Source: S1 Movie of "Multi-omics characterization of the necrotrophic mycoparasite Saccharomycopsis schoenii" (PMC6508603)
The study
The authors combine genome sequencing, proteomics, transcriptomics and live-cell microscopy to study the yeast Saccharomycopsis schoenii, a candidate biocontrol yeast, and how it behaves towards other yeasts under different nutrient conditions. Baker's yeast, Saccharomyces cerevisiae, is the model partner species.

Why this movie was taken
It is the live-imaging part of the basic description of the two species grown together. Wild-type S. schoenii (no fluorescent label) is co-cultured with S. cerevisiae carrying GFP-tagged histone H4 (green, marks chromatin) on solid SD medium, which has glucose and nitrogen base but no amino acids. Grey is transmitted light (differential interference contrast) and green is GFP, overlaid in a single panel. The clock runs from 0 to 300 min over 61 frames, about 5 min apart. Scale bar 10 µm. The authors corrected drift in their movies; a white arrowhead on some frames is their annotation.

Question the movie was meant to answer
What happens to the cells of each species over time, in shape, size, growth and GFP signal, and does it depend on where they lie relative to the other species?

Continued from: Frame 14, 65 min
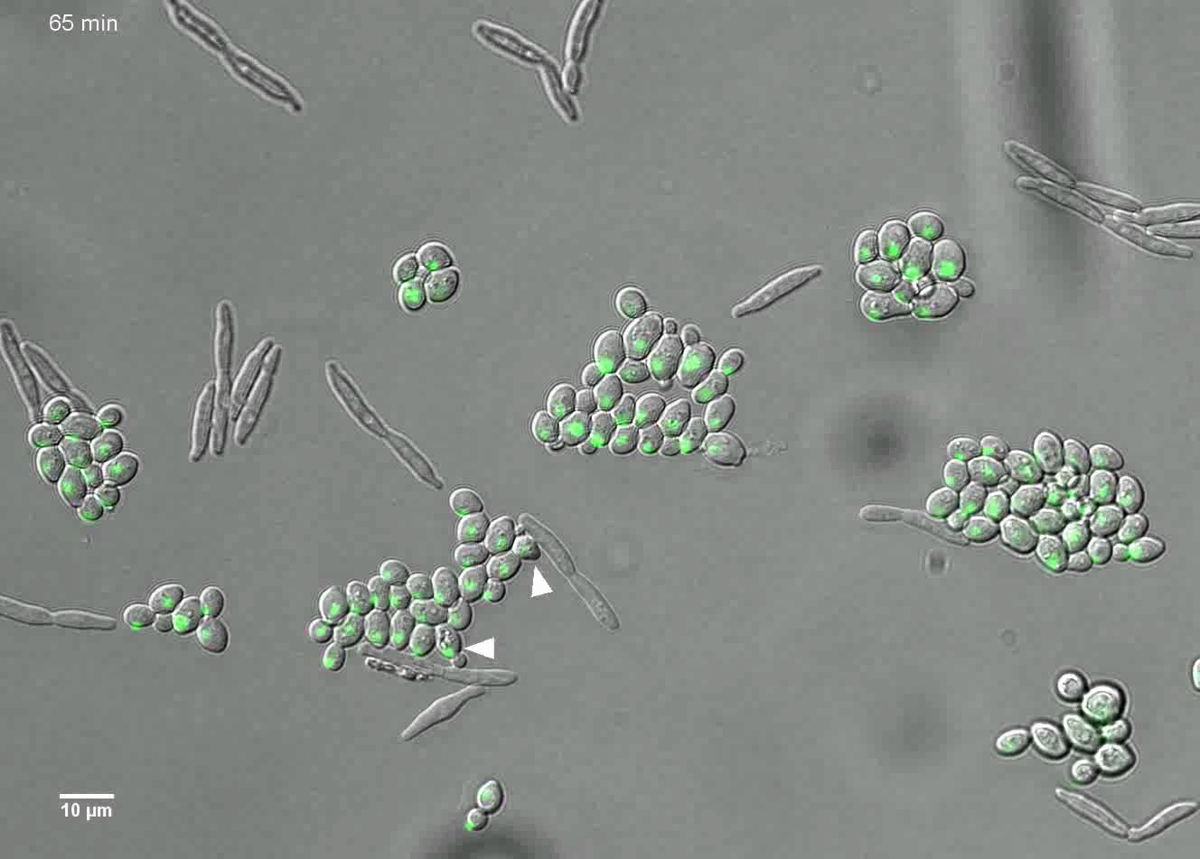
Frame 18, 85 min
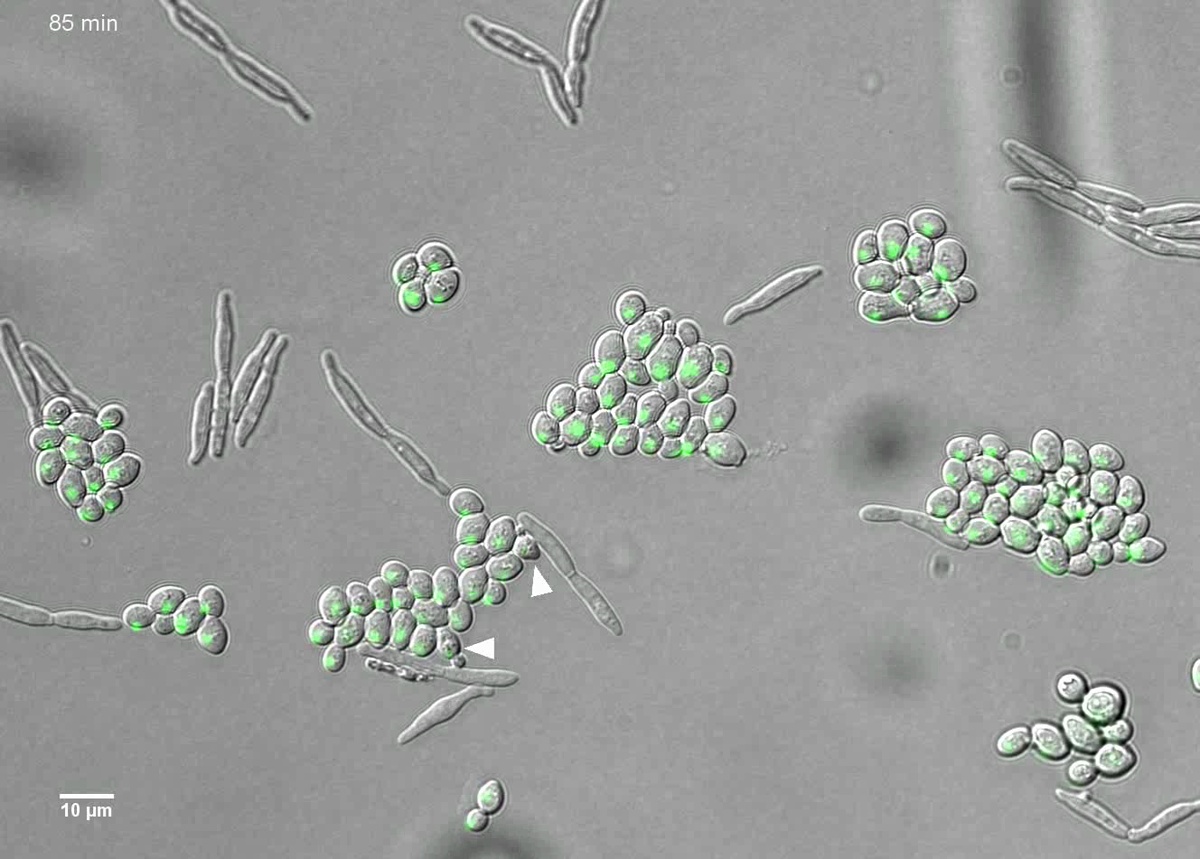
*S. schoenii* growth is speeding up and bringing tips to prey. The isolated cell between two clusters has lengthened by roughly 2 µm in 20 minutes, drawing out its lower end into a narrow tip, and distant cells have also lengthened, so this growth need not depend on a kill; stored nutrients, perhaps including organic sulfur, could support it. One tip has reached the uppermost *S. cerevisiae* cell of the attacked cluster. The chain, about 5 µm from prey at the start, now virtually meets the small *S. cerevisiae* group, and another tip has closed most of the gap to the left-edge cluster. In the lower-right corner, an *S. schoenii* cell has begun a side branch on the flank facing the cluster, which hints that prey may bias where growth starts. One case cannot exclude chance.

The second victim has now shrunk, supporting the sequence of lost internal order followed by volume loss. Its neighbours remain full.

*S. cerevisiae* still grows away from its predator: small buds in the central and upper-right clusters look larger, while cells shift as they crowd together. The *S. schoenii* cell touching the large cluster has neither clearly lengthened nor visibly killed.

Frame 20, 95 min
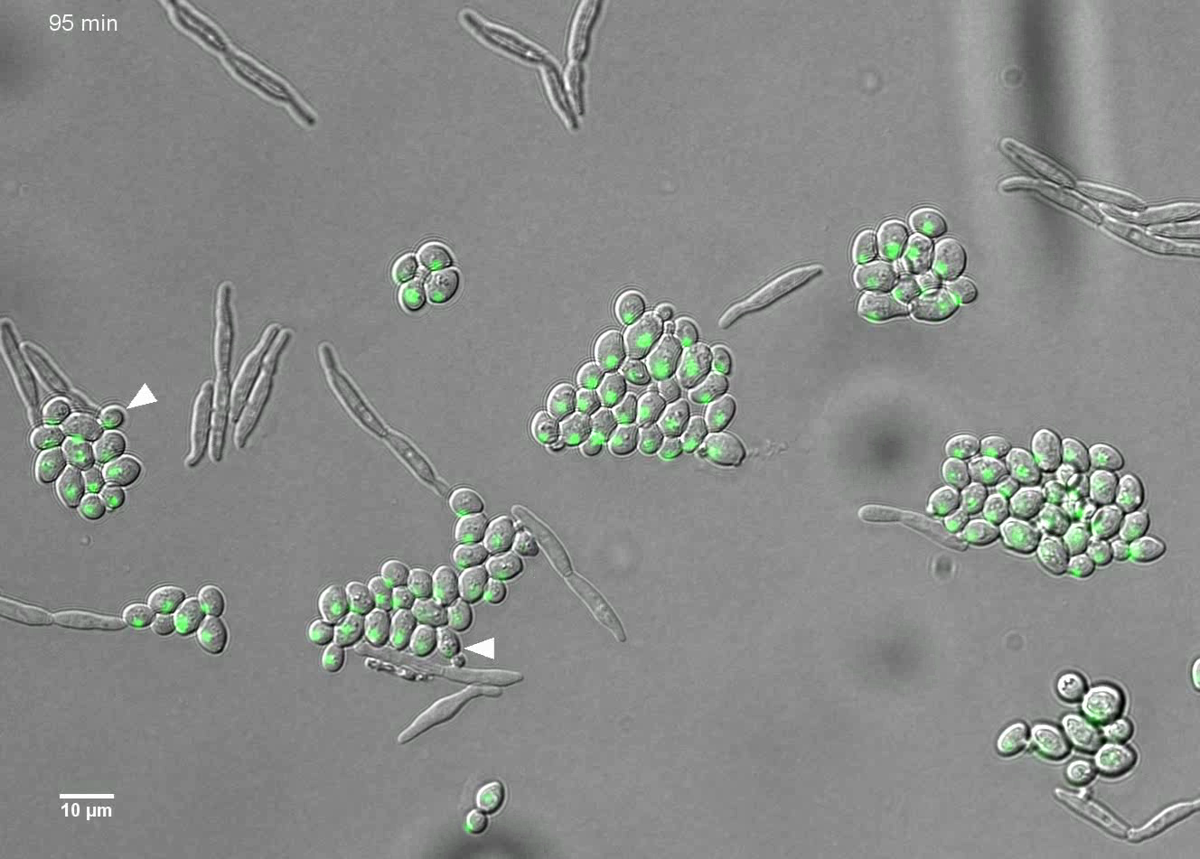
*S. schoenii* is now making new contacts rather than clear new kills. In the left-edge cluster, the tip that had nearly closed the gap lies against the newly arrowed *S. cerevisiae* cell. That cell keeps its rounded outline and a discrete H4-GFP spot, so wall, turgor and nucleus appear intact and no peg is resolved; it is a candidate target. The chain's tip, which grew across several micrometres of open surface, now touches the nearest cell of the small group, also still full. In the lower-right corner the side branch has lengthened to about 2 µm and points straight at a bud. Polarized growth thus delivers predators to prey.

*S. schoenii* tips continue to extend, some by about 1–1.5 µm in ten minutes, both beside the first victims and well away from prey, so elongation still does not require a kill. The lower attacker's free end, static through its kill, has begun to move, which fits growth resuming after an attack, as reported elsewhere [PMC11392346]. The uppermost cell of the twice-attacked cluster stays plump despite tip contact, so contact is again not immediately lethal.

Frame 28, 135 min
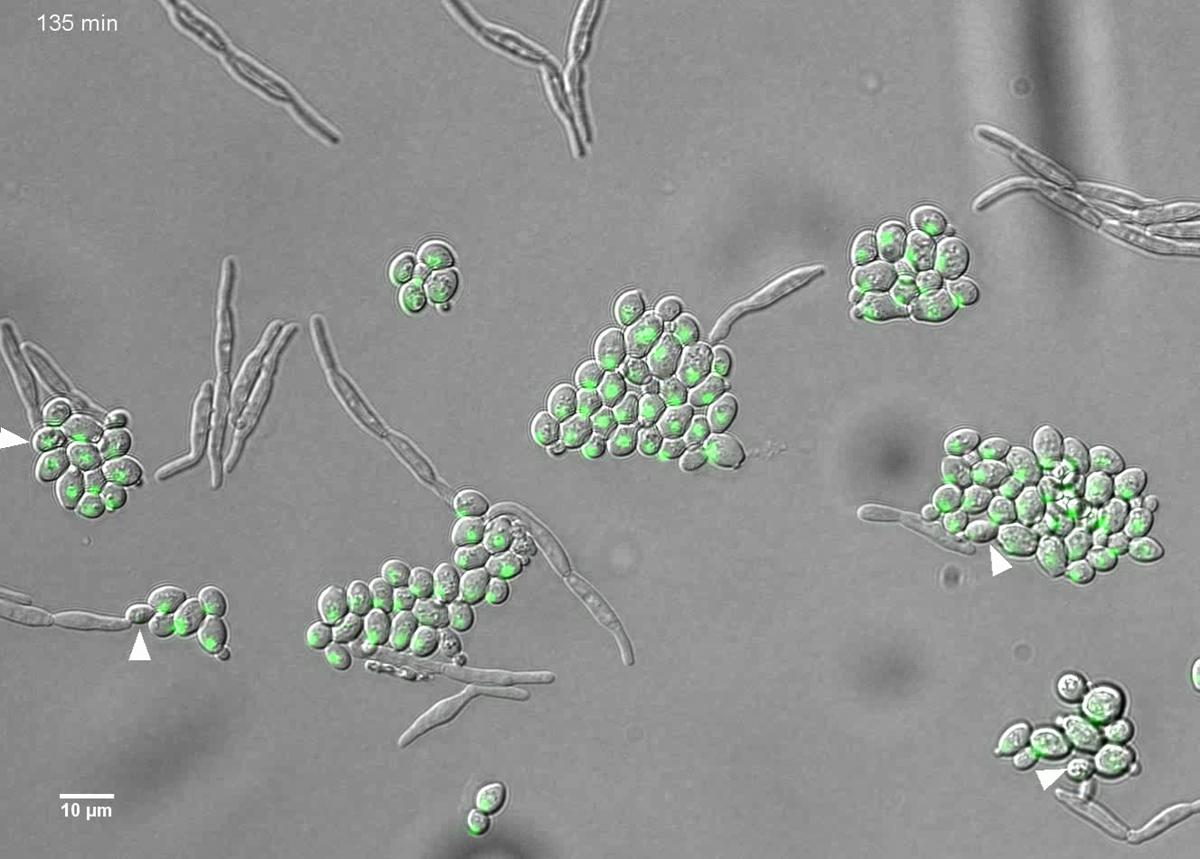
*S. schoenii* killing has spread from single events to a wave across several clusters. The chain-tip victim roughened at 110 min, about 25 minutes after contact, then collapsed by 125. The arrowed left-edge candidate lost its H4-GFP and shrank at 115–120. In the lower-right cluster, the side branch reached a bud by about 105 and the bud was granular by 125; the short projection joining them is this growing branch, too broad and long to be a peg itself. In the large cluster, an arrowed cell touched since the start roughened only at about 115 and has since shrunk and dimmed. My earlier cases of harmless contact were therefore partly delays, and advancing tips killed faster than this long-resting contact, perhaps because polarized growth sites can be turned into pegs [PMC11392346].

Two more left-side cells are failing: a second arrowed, mottled one in the left-edge cluster, and an unmarked one near the lower predator's inner end in the first-attacked cluster, shrunken since about 115.

Distant *S. schoenii* tips lengthened about 5–6 µm, much like an attacker's, so growth still does not require feeding. The isolated cell's narrow tip has reached the central cluster. Unattacked *S. cerevisiae* keep forming buds, again arguing against a diffusing toxin.

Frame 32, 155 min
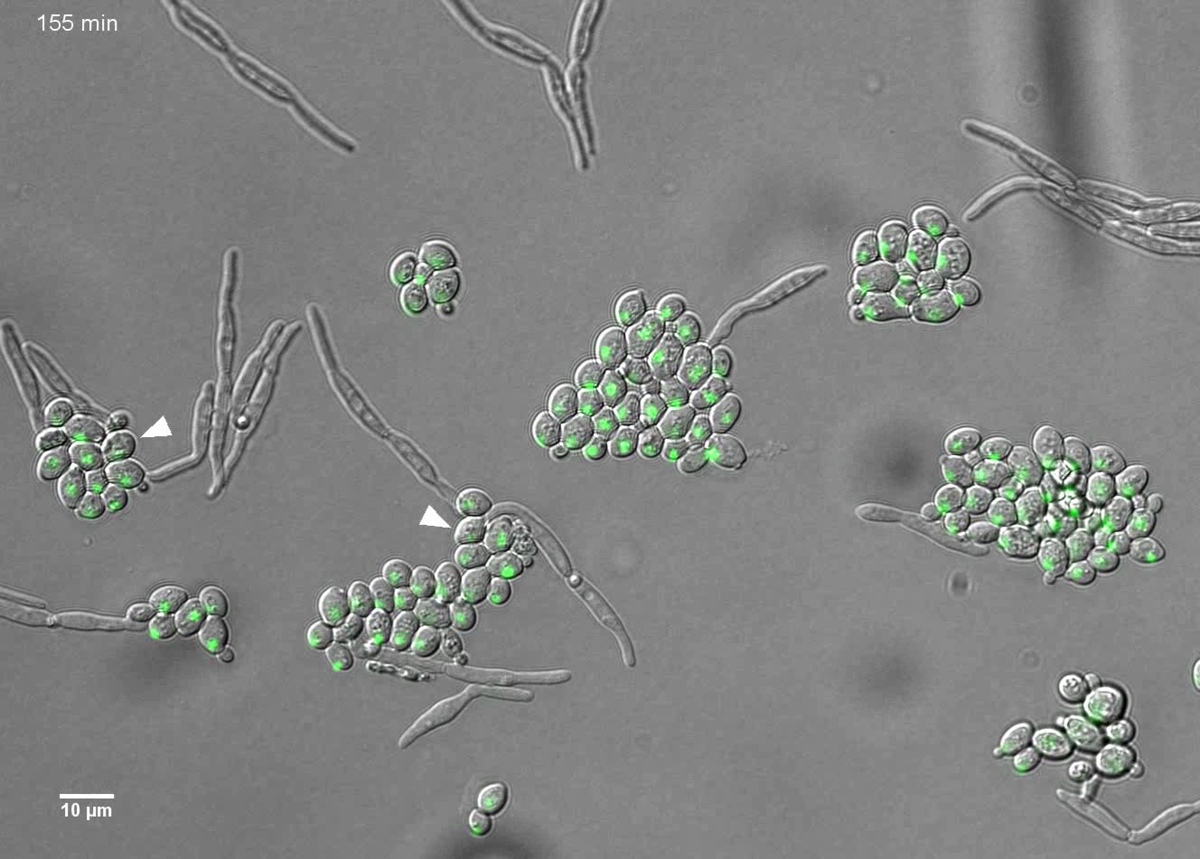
*S. schoenii* is moving on to additional prey. In the first-attacked cluster, the arrowed *S. cerevisiae* cell below the uppermost one turned coarsely granular at 140–145 min, soon after a curving *S. schoenii* tip reached it. It has since lost about 70% of its H4-GFP with little loss of volume, while its neighbours stay bright, so it is probably being killed. In the left-edge cluster, the newly arrowed cell beside the shrunken third victim is uneven inside and has dimmed since 140, probably another attack. A second *S. schoenii* tip has come close to this cluster meanwhile, but farther down, so it is not the obvious killer. The second left-edge victim has lost its discrete H4-GFP. Near the first-attacked cluster's lower predator, an unmarked cell has turned granular since about 150, another possible victim. The chain-tip victim has lost its remaining H4-GFP, consistent with leakage or degradation.

Distant *S. schoenii* tips gained roughly 2–3 µm, about as much as one beside victims, so growth still shows no feeding advantage. Small round bodies appear on several filaments, probably new buds rising out of focus.

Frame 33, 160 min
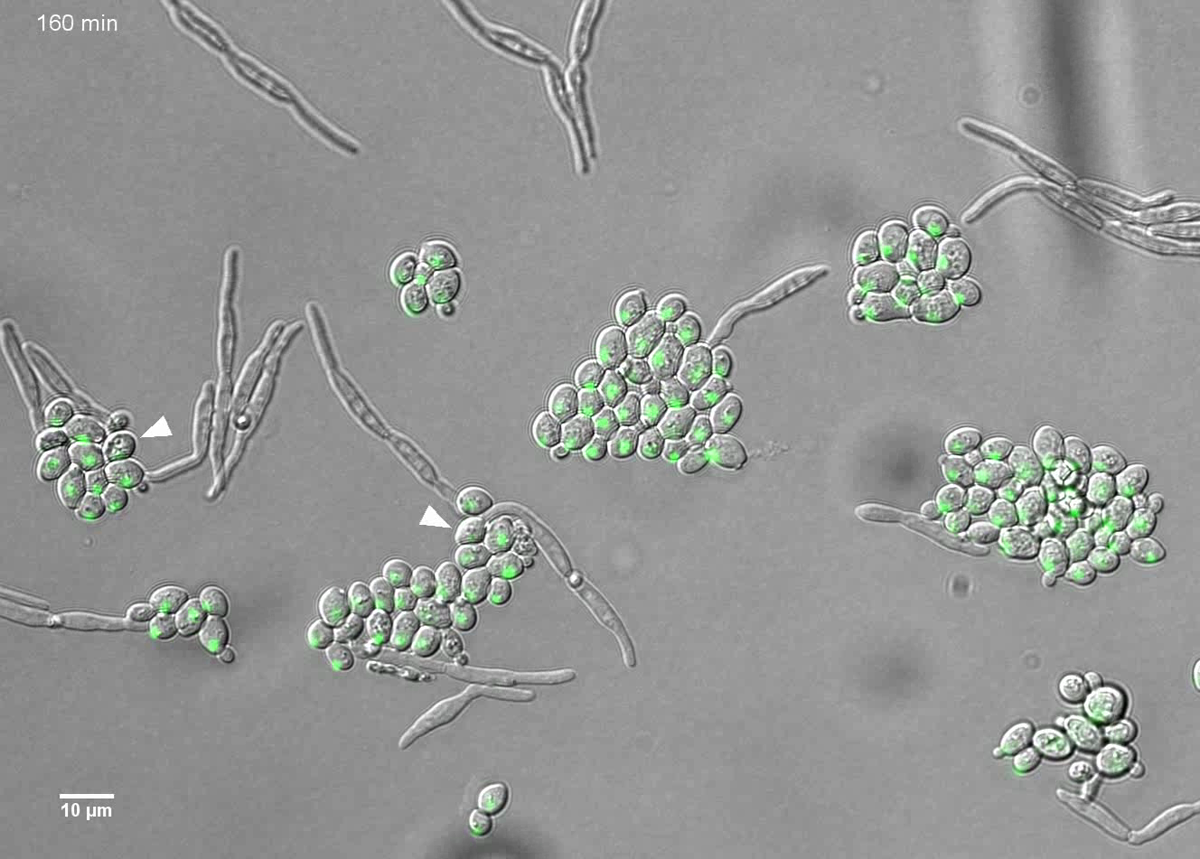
*S. schoenii* has probably completed another kill in the left-edge cluster. The arrowed *S. cerevisiae* cell, dimming since about 145 min, is now coarsely granular with weak H4-GFP, while its outline has shrunk only slightly. This resembles the second victim, where internal order failed before most of the volume was lost, and fits a breach that leaks slowly behind a still supportive wall. The arrowed cell in the first-attacked cluster shows the same pattern: its outline remains full but only a trace of H4-GFP is left, so it too is probably dead or dying.

*S. schoenii* keeps growing away from victims. A curved filament has extended by about 1 µm and nearly reached the intact upper-right cluster. Its nearest *S. cerevisiae* cells are turgid, so proximity alone shows no effect.

In that cluster, H4-GFP at a mother-bud junction now looks more clearly divided between the two compartments, possibly late anaphase, although focus could contribute. If so, unattacked prey are still cycling while others die.

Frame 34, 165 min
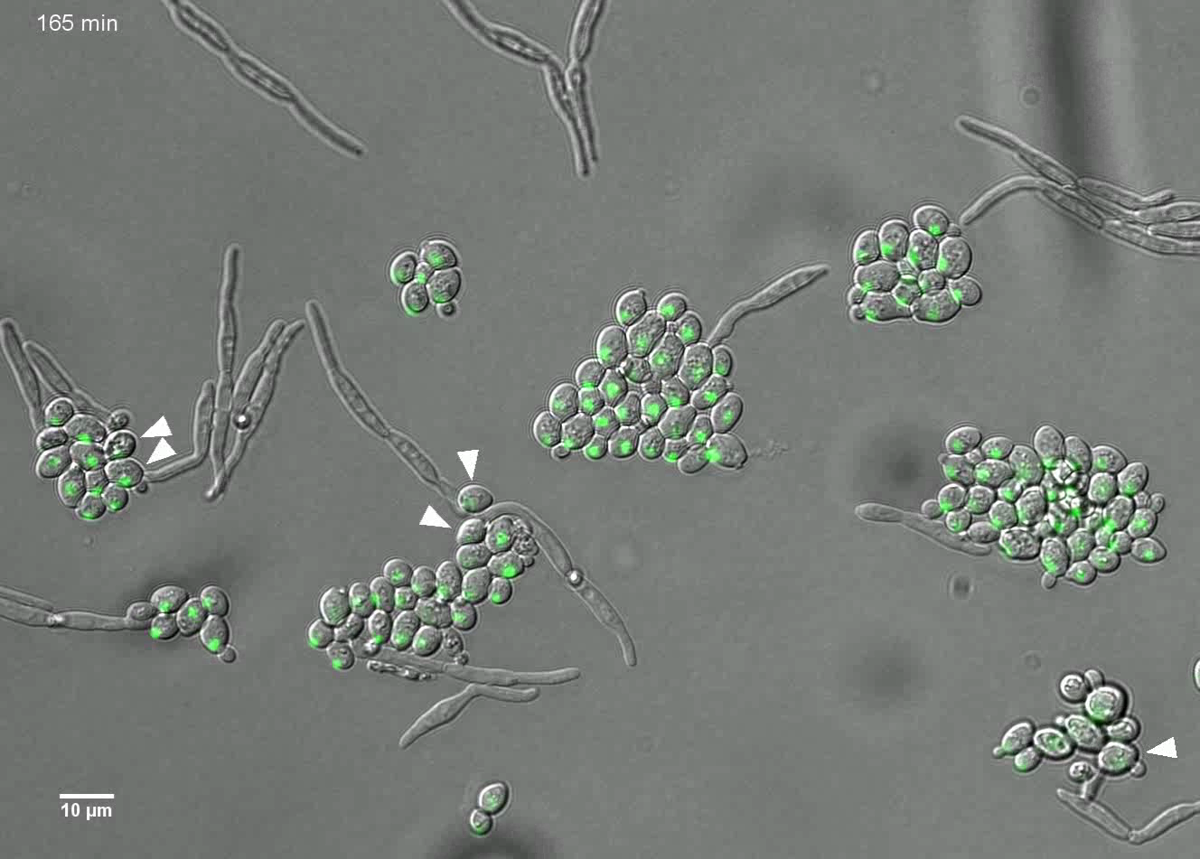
*S. schoenii* now has a larger front of candidate prey, but no additional *S. cerevisiae* cell has clearly collapsed in these five minutes. Three newly arrowed cells still hold their volume and H4-GFP, so their walls and chromatin have not visibly failed. One lies in the left-edge cluster at the second *S. schoenii* tip, which arrived only recently. Another is the uppermost cell of the first-attacked cluster, touched since about 85 min. If both die, contact time alone would be a poor predictor of killing; the predator's readiness or the peg's position may matter more. The third sits beside the small granular victim in the lower-right cluster. There the route is visible: the *S. schoenii* side branch that met the first victim has grown past it and now reaches the larger cell.

The earlier left-edge victim remains coarsely granular and fairly full, with only weak H4-GFP, consistent with lasting damage. In the large cluster, an *S. cerevisiae* cell beside the predator looks rougher, but image contrast also rose. The curved *S. schoenii* tip is now within about 1 µm of the upper-right cluster, whose cells remain full.

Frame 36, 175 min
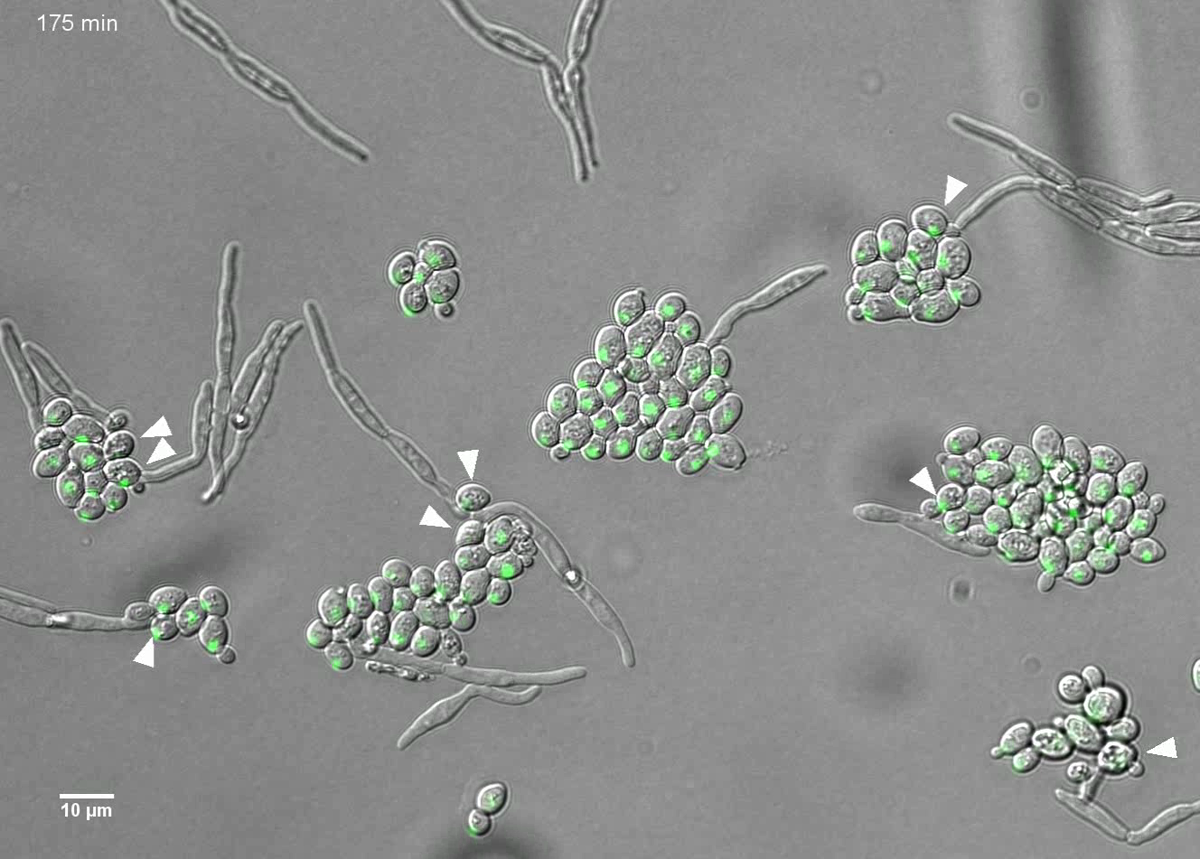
*S. schoenii* is converting several candidates into probable kills within ten minutes. In the lower-right cluster, the arrowed *S. cerevisiae* cell reached by the side branch has become coarsely granular, about 10 minutes after the branch arrived. In the left-edge cluster, the cell at the second *S. schoenii* tip has also roughened, though it keeps some H4-GFP; the victim above it is smoother and has lost most of its signal, probably through slow loss of contents. The uppermost cell of the first-attacked cluster looks mottled and slightly smaller, about 90 minutes after contact, and the arrowed cell below it has almost no H4-GFP left. The recently reached left-edge cell is failing almost together with the uppermost one, so predator readiness or peg placement probably matters more than contact time.

Three further *S. cerevisiae* cells are now arrowed. The one in the large cluster has become grainy while keeping H4-GFP, an early sign of damage. Those at the chain tip and in the upper-right cluster remain full. At the latter, the curved *S. schoenii* tip now meets the cell's edge, where a small bud lies. Untouched prey stay turgid.

